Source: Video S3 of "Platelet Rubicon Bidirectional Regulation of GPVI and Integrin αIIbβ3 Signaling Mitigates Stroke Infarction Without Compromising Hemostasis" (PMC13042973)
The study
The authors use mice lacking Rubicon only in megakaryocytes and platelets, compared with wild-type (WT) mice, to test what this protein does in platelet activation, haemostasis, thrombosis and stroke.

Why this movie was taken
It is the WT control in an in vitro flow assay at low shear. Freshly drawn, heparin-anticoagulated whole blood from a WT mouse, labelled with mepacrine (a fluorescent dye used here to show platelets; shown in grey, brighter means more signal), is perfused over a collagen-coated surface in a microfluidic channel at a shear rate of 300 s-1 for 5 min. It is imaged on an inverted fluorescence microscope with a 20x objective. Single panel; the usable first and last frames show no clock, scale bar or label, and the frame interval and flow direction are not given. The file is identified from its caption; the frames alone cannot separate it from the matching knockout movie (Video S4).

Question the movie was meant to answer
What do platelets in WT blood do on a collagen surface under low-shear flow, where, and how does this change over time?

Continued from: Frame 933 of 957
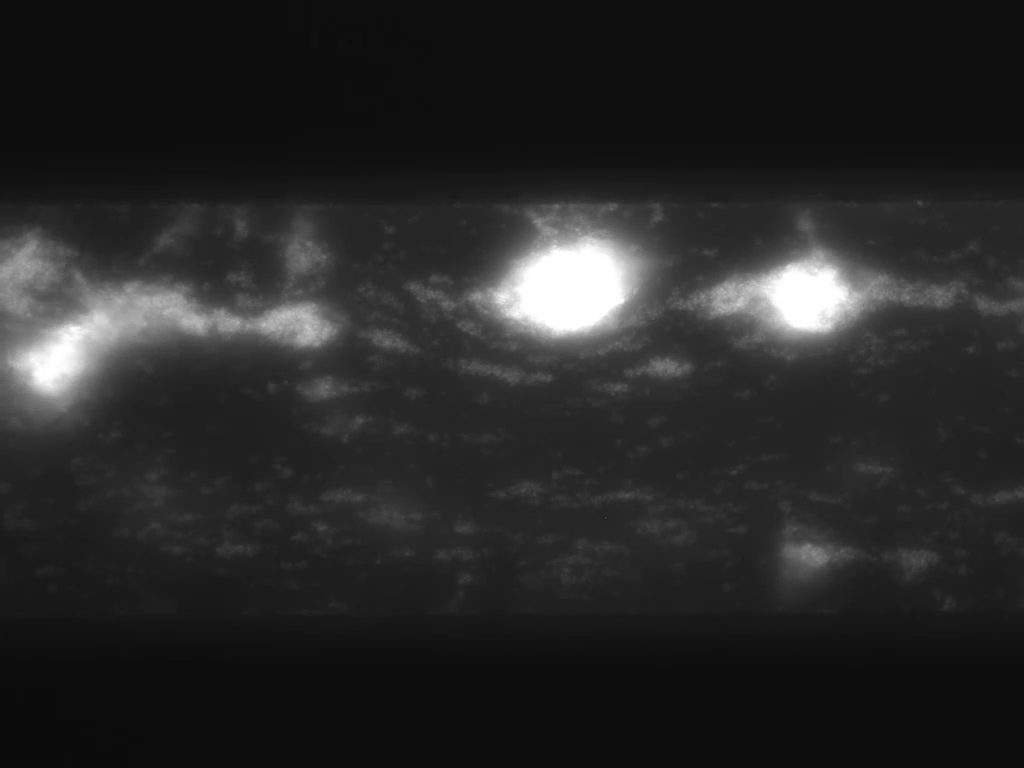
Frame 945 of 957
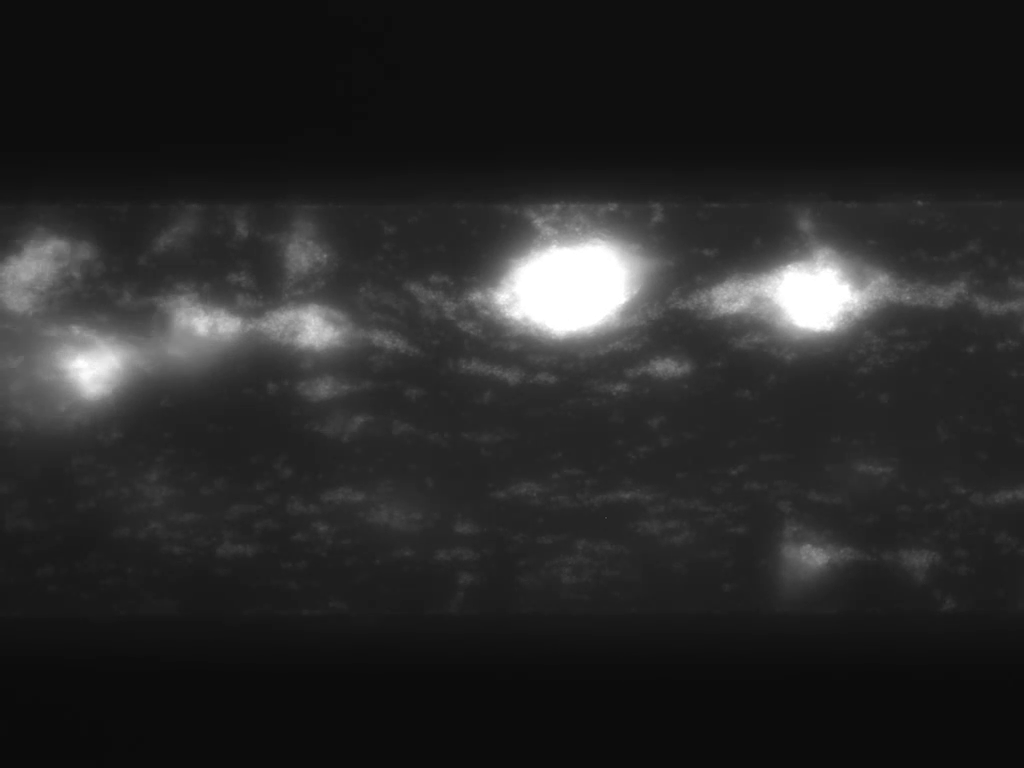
The platelet limb is failing in its middle while its two ends hold together better. Its bright body creeps downstream, faster after about frame 939, and the arch ahead of it thins until only a blurred neck remains by frame 945. The arch's grainy platelets gather against the fixed aggregate, so αIIbβ3-fibrinogen cohesion there probably outlasts the links in the neck. The neck looks too slack to be the body's main tether, so weak, repeatedly broken contacts with the collagen or its deposits may now slow it.

The body shrinks and loses mepacrine saturation while haze spreads behind it, which suggests shedding or spreading of stacked platelets, though part of the body may be rising out of focus. The wall-side patch also shifts downstream by frame 945, so its hold on the surface is less firm than I proposed at frame 933.

The tapered neighbour's core inches onward, while the main thrombus, triangle and small deposits largely hold.

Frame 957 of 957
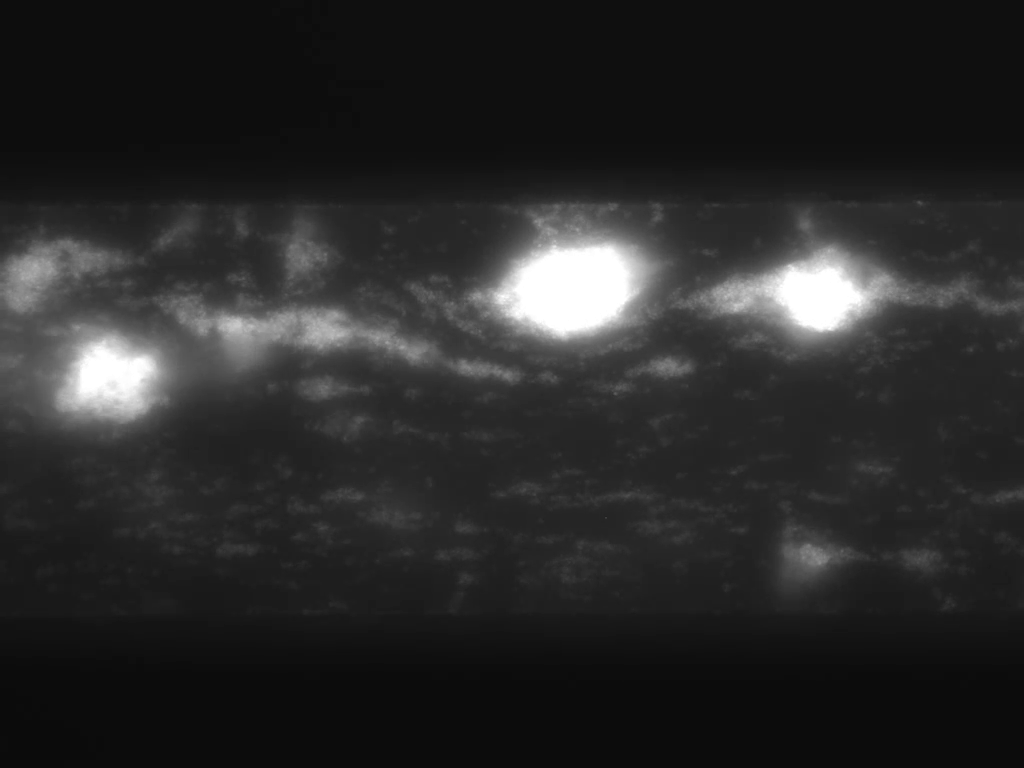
The incoming mass has almost lost its link to the aggregates ahead, and more platelet material appears to reach it from upstream. Its dimming core creeps downstream until about frame 951 while the total mepacrine signal around it hardly changes from frame 945, so this dimming fits spreading or defocus better than shedding. Then within about 1 s, at frames 953-955, a broad, rounded, nearly saturated body replaces the haze behind the core, and the signal across this part of the channel jumps by about 8% and stays up. That is too fast for cell-by-cell recruitment. A second clump arriving from upstream and merging with the first explains the added signal best, although part of the mass rolling or settling into focus could contribute.

The neck fades to faint haze, while platelets ahead of it are drawn downstream. The large aggregate's tail lengthens quickly by frame 951 and joins a small deposit beside the main thrombus, forming one thin strand. Drag is probably rearranging αIIbβ3-linked platelets faster than new ones arrive there. The wall-side patch also grows a tail.

The main thrombus, triangle and most small deposits hold, so WT platelets end with firmly anchored thrombi alongside others that yield, even at low shear.

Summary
WT platelets flowing over collagen probably attach through α2β1 and GPVI, then recruit others through ADP, thromboxane A2 and αIIbβ3-fibrinogen links. The movie shows the resulting adhesion and growth, not these molecules. Times assume the frames span 5 min evenly.

The collagen is bare until labelled blood arrives, at frames 13-19 (about 4-6 s). Fixed platelet spots are plentiful by frame 59 (18 s), partly because focus sharpens then, and form patchy small aggregates by frame 139 (43 s). From about frame 167 (52 s), growth concentrates on a few masses. The main thrombus thickens until its mepacrine core saturates, becomes rounder around frame 649 (203 s) with only one corner receding, and never stops growing; it gains about a quarter in outline between frames 649 and 785. Other aggregates lengthen toward one end. A cell hopping along the surface (frames 673-715) and a released fragment travel the same way, so this end is very probably downstream.

Late on, drag outpaces cohesion in places. Blurred bodies stream past repeatedly from about frame 549 (172 s), the brightest near frame 813 (255 s). The sparser-half triangle loses a piece at frames 867-871 (272-273 s). A large mass creeps in from about frame 849 (266 s), stretches, nearly loses its link to fixed aggregates, and probably receives another clump at frames 953-955 (299 s). The main thrombus stays anchored.

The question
The movie answers this partly. It clearly shows WT platelets adhering to collagen at low shear (frames 59-139), favouring one half of the channel and leaving the midline sparse. They then build a few bulky thrombi among many stalled deposits (frames 167-663), and some masses stretch, break or creep while others hold (frames 785-957).

Saturation hides late growth of the main thrombus, and intensity cannot separate stacking from compaction. Receptors, secretion and true timing are not shown. In the single matching knockout movie, bright signal covers far more of the channel by frame 289 (31% against 4% at one brightness cut-off) and the large masses then look almost stationary. One movie per genotype, with exposure matching unknown, cannot show that either pattern is typical or establish Rubicon's role.

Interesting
1. One early spot pair (frames 16-19) marks where the main thrombus grows, while most deposits stall. The first blood streams already bow slightly near this place, before any thrombus exists, which hints at a fixed irregularity; local collagen or platelet feedback could also select the winners. I am confident of the disparity and only moderately of the seeding. Imaging collagen before perfusion and repeating with P2Y12 or thromboxane blockade would separate these causes.

2. Thrombi differ in mechanical stability: the main one holds, while its tapered neighbour, the triangle and the incoming mass deform, and the passing streaks suggest shedding upstream as well. Tight packing and sustained αIIbβ3 activation may stabilise some, or their collagen anchorage may differ. In other work, blocking myosin IIA makes thrombi unstable and prone to embolise (PMC10877441). I am confident they deform, but unsure why. Confocal imaging with shear steps, faster frames upstream, fibrinogen and active-αIIbβ3 labels, and αIIbβ3 or myosin inhibition would help.

3. The half that received blood first remains more populated, and the midline, which filled last, stays sparse. In the knockout movie the first-filled half, there the opposite one, is also the more populated. This favours delivery by flow over chance uneven coating, but two channels cannot settle it. Collagen mapping, tracer beads and reversed flow in replicate channels would test it.

